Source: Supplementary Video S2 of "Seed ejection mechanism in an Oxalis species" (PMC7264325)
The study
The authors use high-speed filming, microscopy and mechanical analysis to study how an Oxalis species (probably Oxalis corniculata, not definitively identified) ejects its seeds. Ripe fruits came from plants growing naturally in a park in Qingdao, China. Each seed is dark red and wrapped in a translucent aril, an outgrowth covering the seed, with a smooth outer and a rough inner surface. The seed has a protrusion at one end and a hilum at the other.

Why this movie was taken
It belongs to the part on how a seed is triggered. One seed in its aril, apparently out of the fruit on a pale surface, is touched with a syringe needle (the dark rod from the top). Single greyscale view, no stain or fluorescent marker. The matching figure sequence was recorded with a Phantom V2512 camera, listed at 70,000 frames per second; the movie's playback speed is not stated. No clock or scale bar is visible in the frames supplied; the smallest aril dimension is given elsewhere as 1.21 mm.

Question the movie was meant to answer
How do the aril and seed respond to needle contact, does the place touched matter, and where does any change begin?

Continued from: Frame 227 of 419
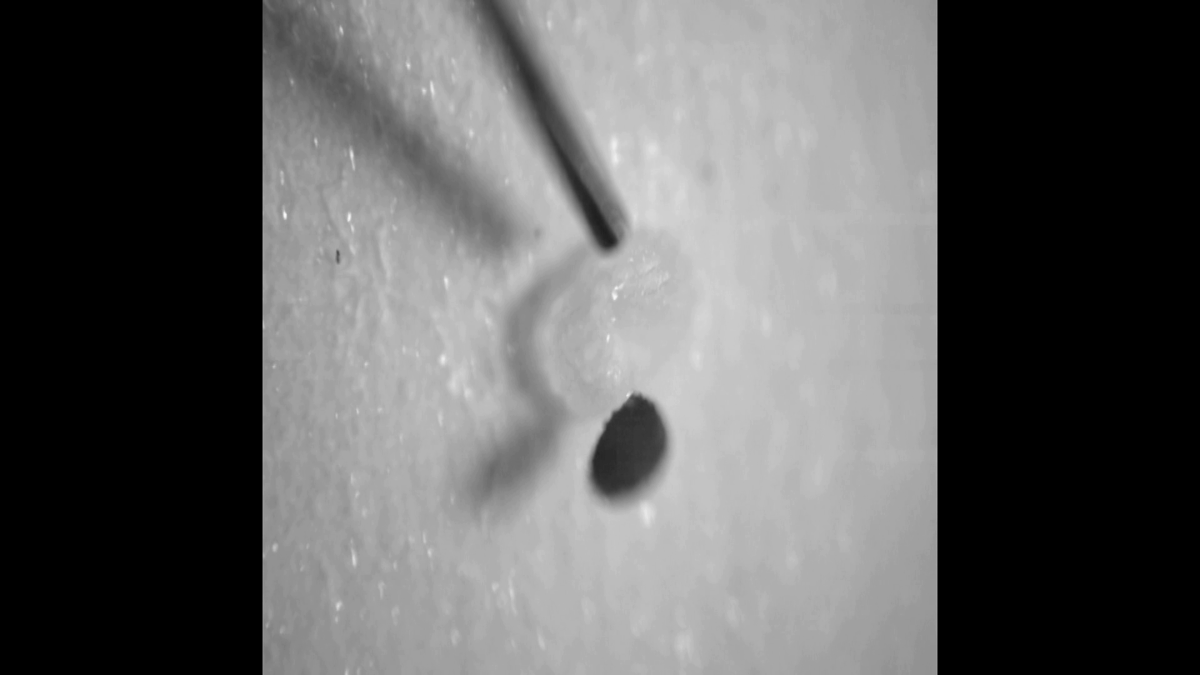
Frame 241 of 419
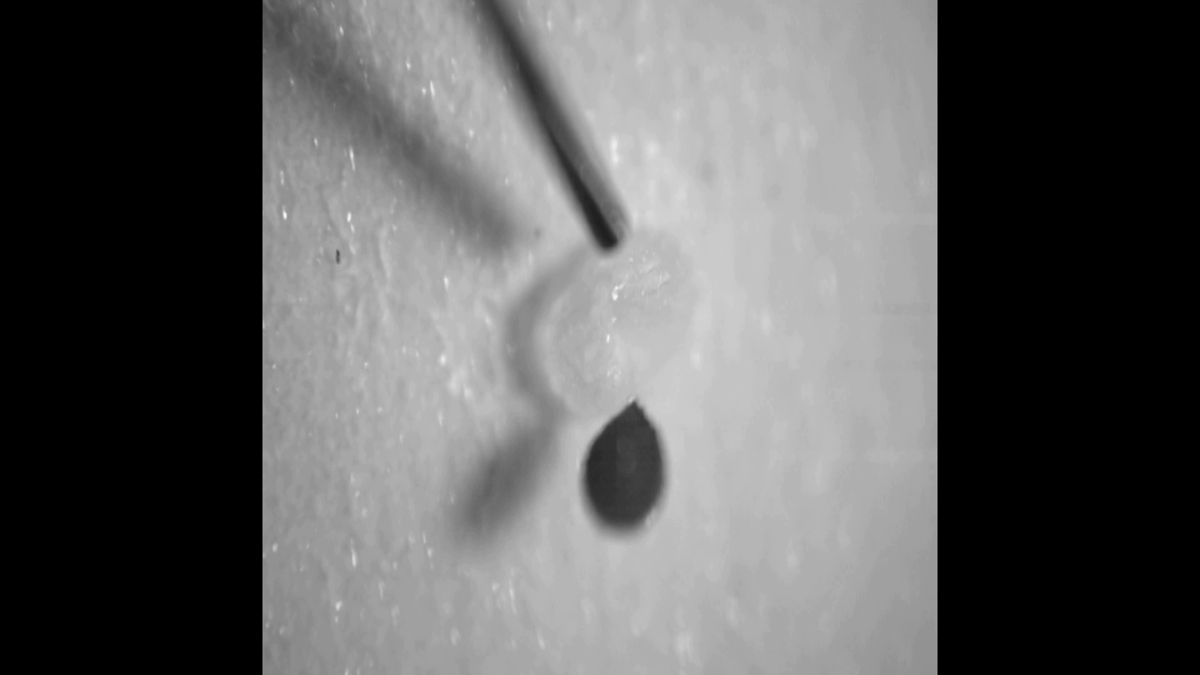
The seed is now tumbling in more than one plane, so the aril's off-centre push probably set up a compound spin rather than a simple roll. Its broad face turns almost fully to the camera: the outline gains roughly another fifth to a quarter in width, and also lengthens by nearly a fifth, as expected if the long axis tips toward the image plane while the roll continues. The far, rounded end advances while the aril-side end hardly moves, and the axis swings back by roughly 15 degrees. A freely spinning, flattened body can show such a reversal in projection without any new push. A hidden strand holding the near end could look similar, but none is visible, and the seed's centre keeps close to its earlier pace.

The aril-side end now looks sharply pointed, so my "blunt" and "tapered" labels described earlier orientations, and partly the aril, rather than fixed seed anatomy. That point may be the protrusion or hilum end. The shadow lengthens and broadens too, consistent with tumbling. The spent aril stays still. The interval was about 160 microseconds if frames match.

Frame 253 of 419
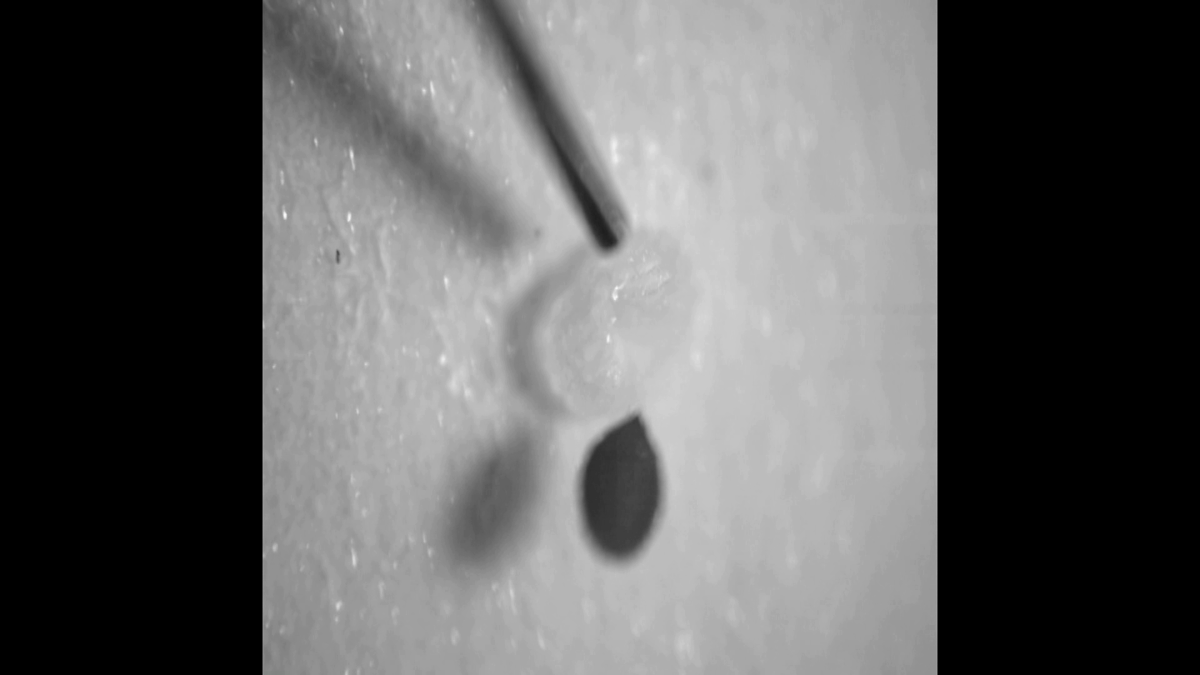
The seed is flying freely, tumbling on the momentum the aril gave it, and its pitch is still bringing the long axis toward the image plane. Its outline lengthens by another 12% or so at nearly constant width, and the far end advances about twice as far as the pointed, aril-side end. That pointed end now moves off the spent aril's margin with no visible strand, further weakening the idea of a tether.

The long-axis roll probably continues too: near broadside, roll hardly alters the width the camera sees, but the shadow, cast from another angle, broadens clearly. The shadow also separates slightly more from the seed, so a slow rise is again plausible.

The seed's centre moves roughly a seventh of its length at a steady pace. If each distinct frame is one camera frame, this took about 140 microseconds, implying very roughly 1 to 1.5 metres per second in this view for a seed of 1 to 1.5 mm, typical of O. corniculata. Gravity and drag have little time to act. The aril stays unchanged.

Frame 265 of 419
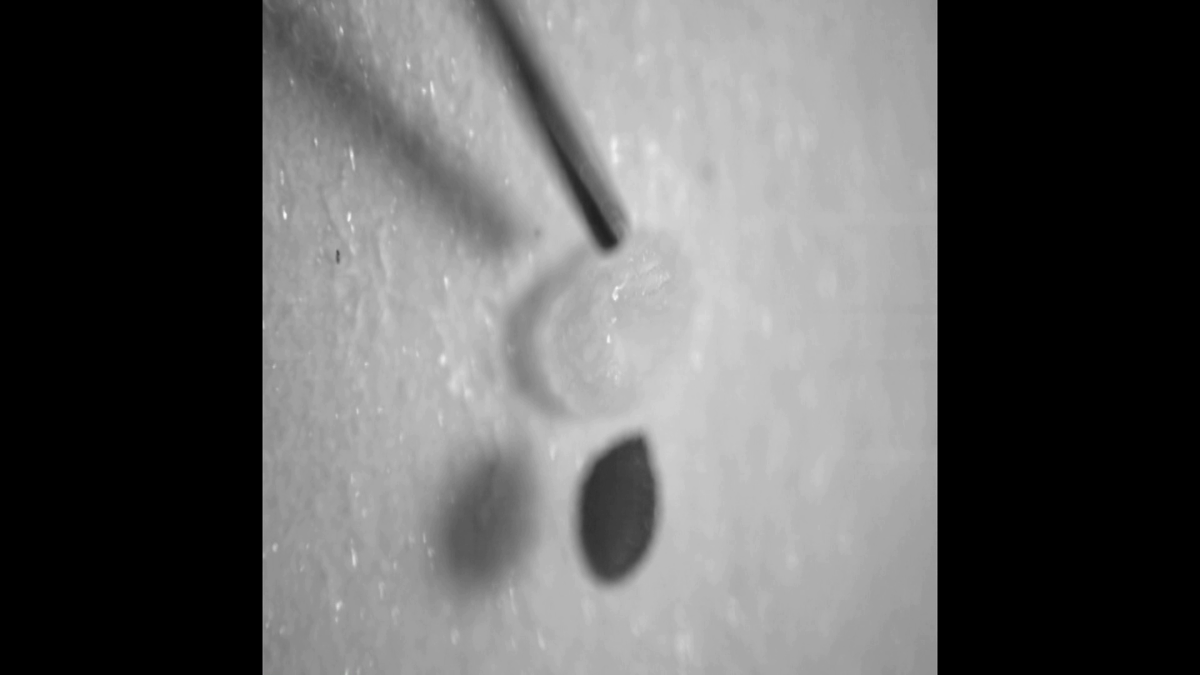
The seed is now clear of its spent aril in this view, coasting on momentum gained during recoil. A gap opens beyond the aril's margin with no strand across it, the strongest evidence so far against a tether. The seed's centre again moves about a seventh of its length, so speed is nearly unchanged.

The tumble is reaching a different phase. The pointed end now advances almost as far as the far end, and the outline lengthens only 3–4%. The long axis is probably close to the image plane, where further pitch barely changes its apparent length; the spin need not have slowed.

Roll probably continues: the point becomes a blunter, oblique corner and the shadow grows broader and rounder, while the outline's width hardly changes. That corner could be the protrusion or the hilum end. The centre of the shadow draws about 5% farther from the seed, which fits continued slow rise, although the shadow's changing shape limits this measure. The aril stays everted and still. If frames match, this took about 140 microseconds.

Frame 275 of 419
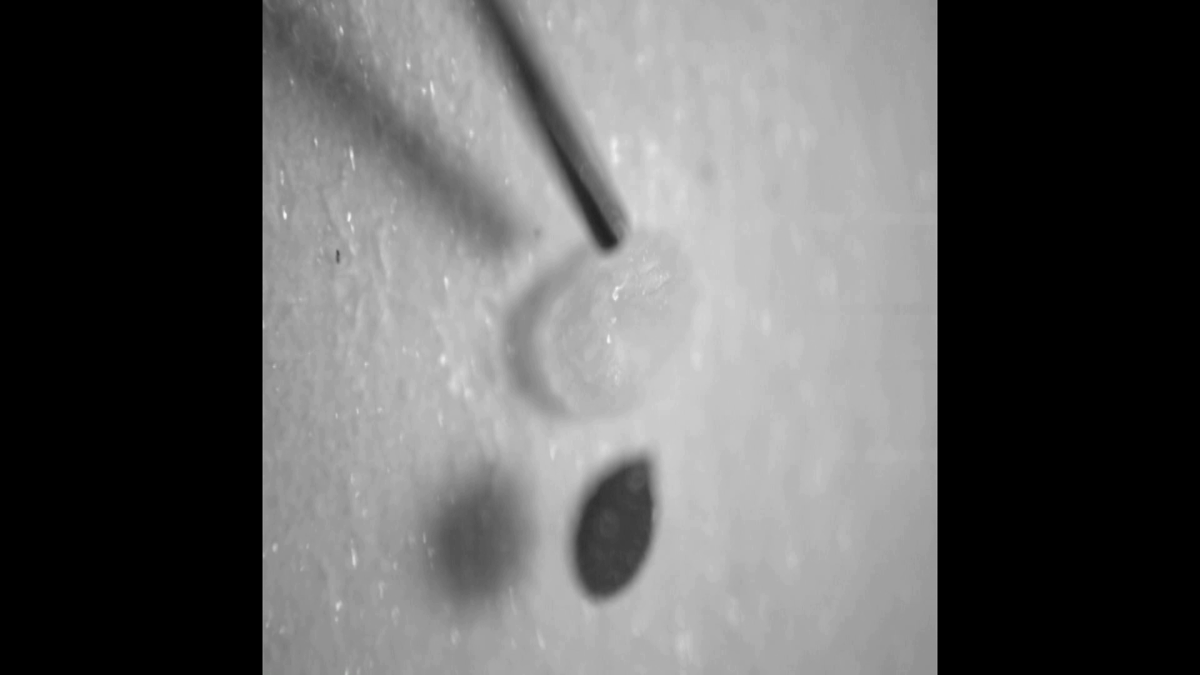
The seed is still in free flight and still turning, although its outline alone shows only a small change, shortening by about 6% at nearly constant width. Small, blurred pale spots appear on its dark face, first near the far end, then near the middle and beside the pointed corner. They are probably highlights from successive ridges or wet patches of the seed coat as they turn through the light. They support my guess that the spin continued while the apparent length stayed nearly constant.

The long axis also swings back roughly another 6–7 degrees, and the shadow shortens into a rounder, softer patch. Tumbling explains the rounding, while the softening and a slightly wider gap between seed and shadow suggest slow rise.

The seed's centre moves about an eighth to a seventh of its length, a nearly unchanged pace, so drag has yet to slow it noticeably. The spent aril stays still and everted, adding no further push. If frames match, this took about 130 microseconds.

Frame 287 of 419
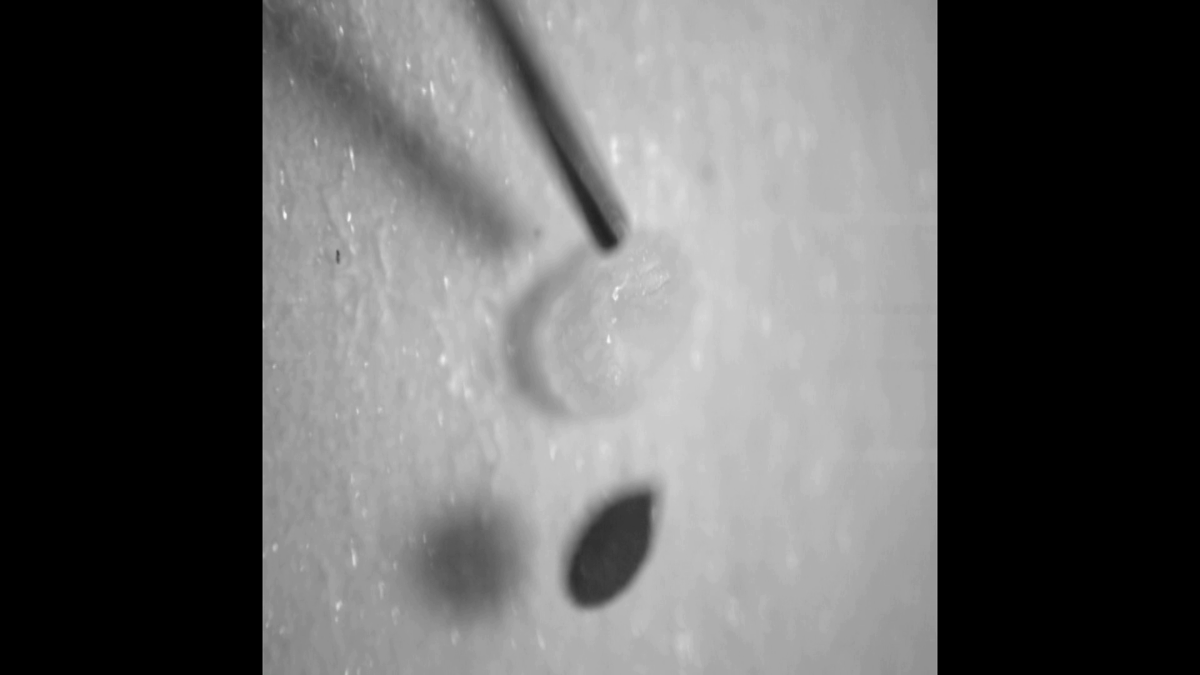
The seed is coasting and has entered the next phase of its tumble: its long axis is probably now tipping out of the image plane. Its outline shortens by about 5%, and the pointed, aril-side end advances roughly twice as far as the rounded far end, reversing the pattern seen before frame 253. A steady pitch carrying the axis through broadside would explain both changes without a new force. The outline also narrows by about a tenth, so the roll is starting to turn the broad face away from the camera.

The axis meanwhile swings another 10 degrees or so in the same direction as before, with the far end moving toward the needle side. The pale spots fade and leave the face uniformly dark, as expected if the ridges or wet patches that caught the light have turned away.

The seed's centre moves about an eighth of its length, still without obvious slowing. Its separation from the softening shadow grows only slightly, so continued rise is plausible but weakly supported. The spent aril stays everted and still. If frames match, this took about 140 microseconds.

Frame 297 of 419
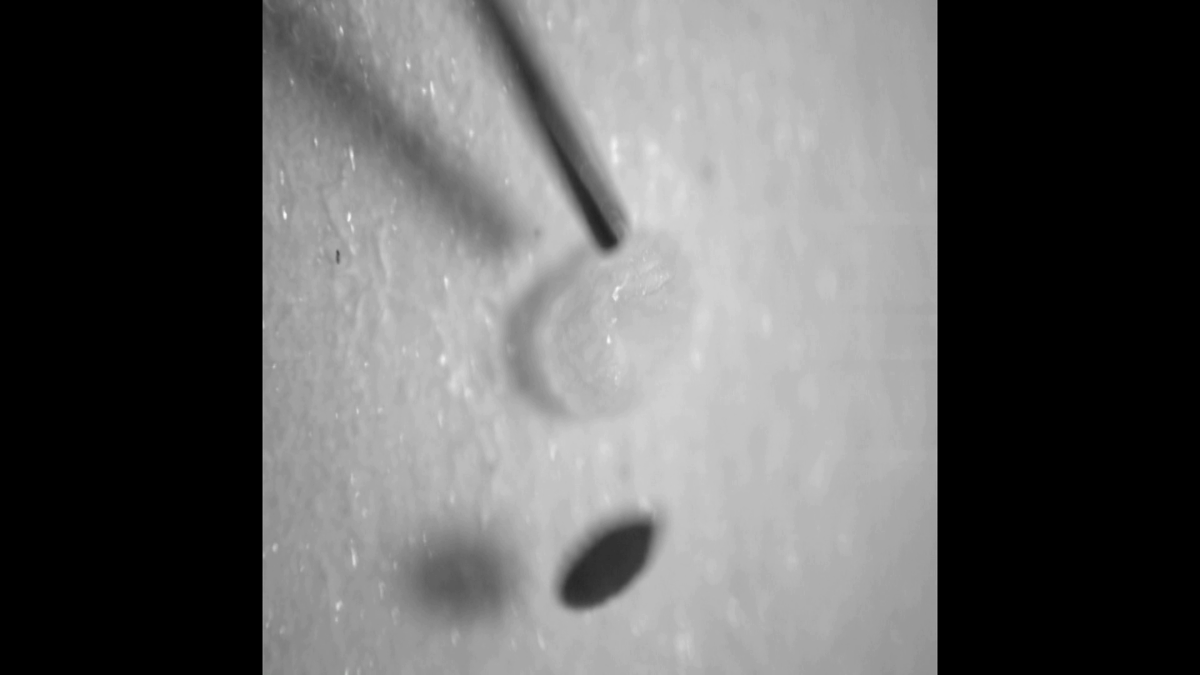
The seed is still coasting and tumbling, and its long axis is tipping farther out of the image plane. Its outline shortens by another tenth or so, the pointed end keeps advancing, and the rounded far end hardly advances, slipping slightly toward the needle side instead. The far end has probably not struck anything, because the seed's centre still moves about an eighth of its length from the needle; rotation simply cancels that end's forward travel.

The axis swings roughly 13 degrees, faster than before. Foreshortening can make a steady spin look faster in projection, so no new torque is needed. The outline also narrows by nearly a fifth and the shadow flattens into a transverse oval, so the long-axis roll is clearly continuing on top of the pitch.

The gap between seed and shadow hardly changes, so this interval gives little support for further rise. The spent aril stays everted and still. If frames match, this took about 110 microseconds.

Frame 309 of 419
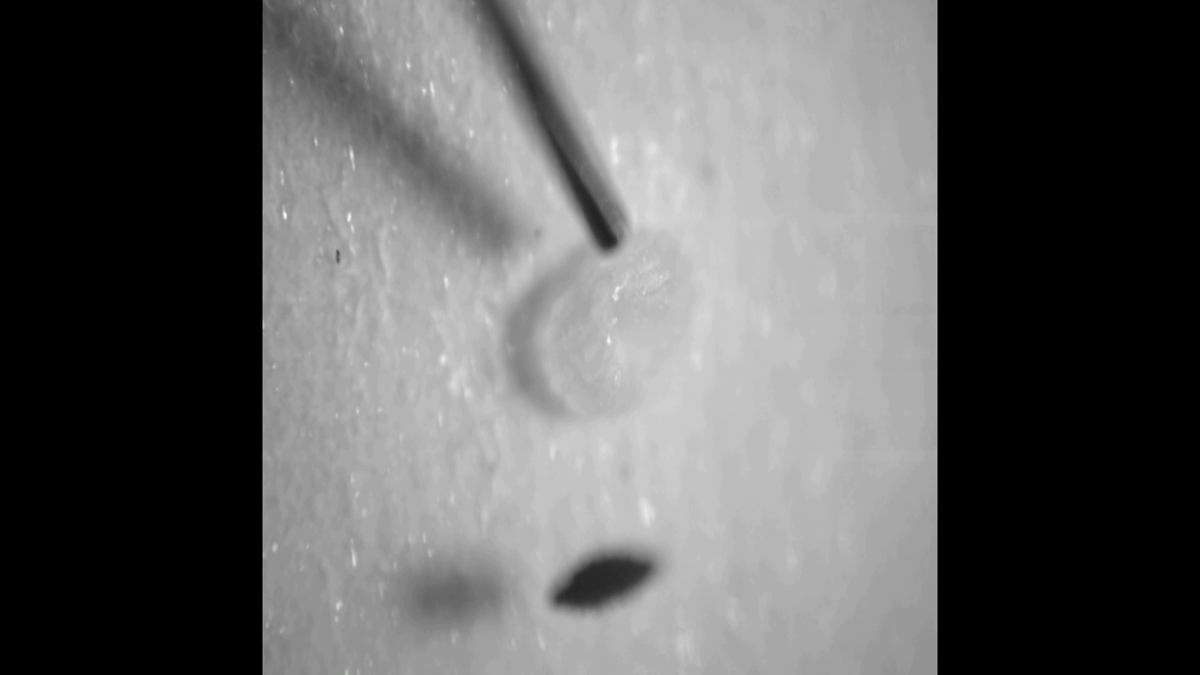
The seed is still coasting, and its long-axis roll is bringing it back toward edge-on. Its outline narrows steadily by about a quarter and the rounded far end becomes more tapered. Ridge teeth reappear along the edge away from the needle, where the seed coat's relief again stands out in profile. The previous narrow view was near frame 196, so the seed may have made roughly half a turn since then. That would mean about 350 turns per second if each distinct frame is one camera frame, in line with my earlier estimate. Spin has therefore probably lost little to drag.

Pitch continues too: the length shortens by about a tenth, and the long axis swings roughly 20 degrees as the pointed end advances and the far end slips toward the needle side. The centre moves about an eighth of a seed length, with no clear slowing. The shadow flattens further and draws only marginally farther from the seed, but both blur more, which fits continued slow rise. The spent aril remains still.

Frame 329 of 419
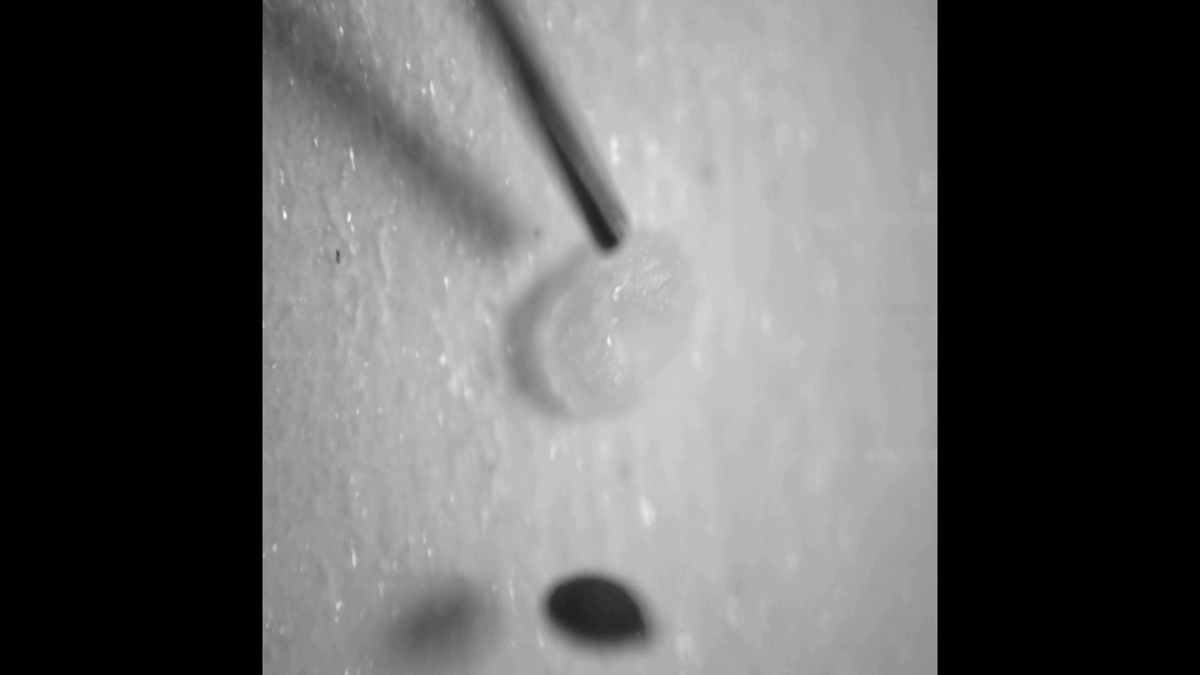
The seed is still in free flight, and its continuing roll has carried it through the edge-on view, so a broad face is turning back toward the camera. Its outline is narrowest near the start, then widens steadily by about half while its length changes little, and the ridge teeth lose prominence. This supports the earlier estimate of half a turn since about frame 196, or roughly 350 turns per second if each distinct frame is one camera frame.

The long axis also swings 35–40 degrees in the same direction as before. The aril-side end swings past the far end, which now lies slightly nearer the aril than it did. Compound rotation explains this without any new contact.

The seed's centre travels nearly a quarter of its full length in about 240 microseconds, so air drag has not obviously slowed it. The shadow grows rounder as the seed turns, and its centre draws about 5% farther from the seed, so slow rise probably continues. The spent aril stays still.

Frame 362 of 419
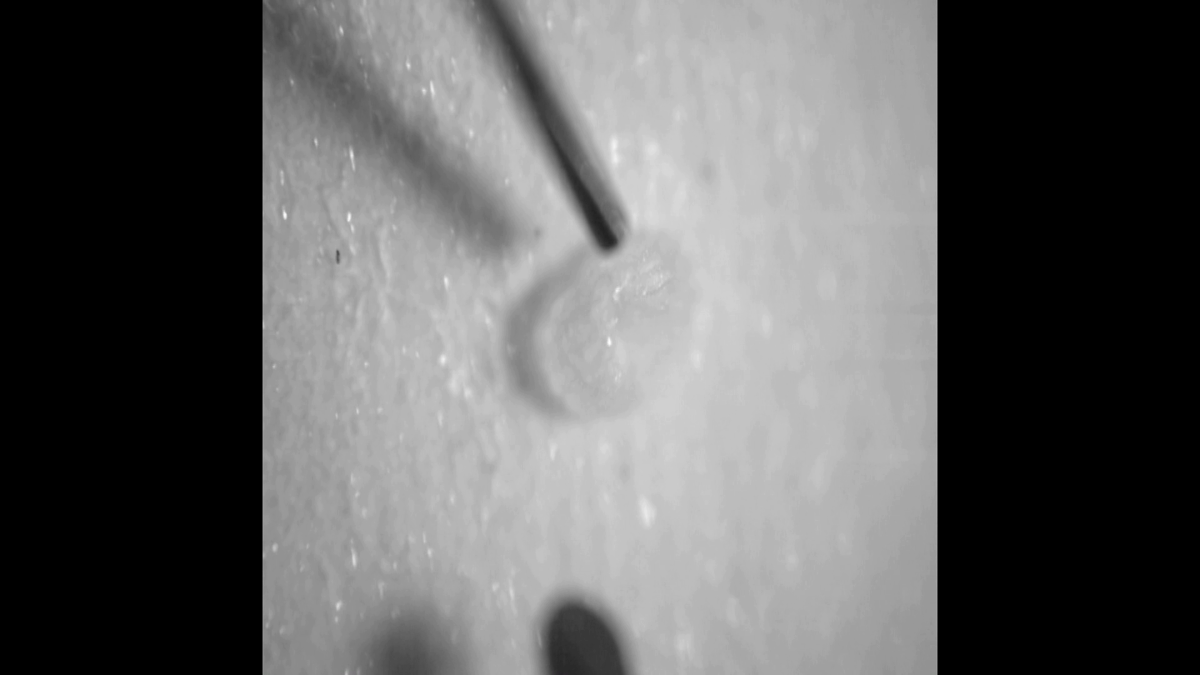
The seed is leaving the field still tumbling, so the angular momentum from the aril has outlasted contact by well over a millisecond if movie and camera frames match. The pointed end swings away from the aril, turning the long axis roughly another 50 degrees in the same direction as before. The rounded end now trails, so since frame 265 the seed has turned nearly end for end in this view. That trailing end advances only slowly, probably because rotation offsets part of its forward travel. The seed is increasingly cut off from about frame 340, so its speed and roll can no longer be judged reliably.

Both seed and shadow soften and their separation grows slightly, which again favours slow rise out of the focal plane.

The spent aril stays everted and shows no sign of re-closing, consistent with an irreversible, single-use release. The opening began beside the needle here, but one trial cannot show whether the place touched matters.

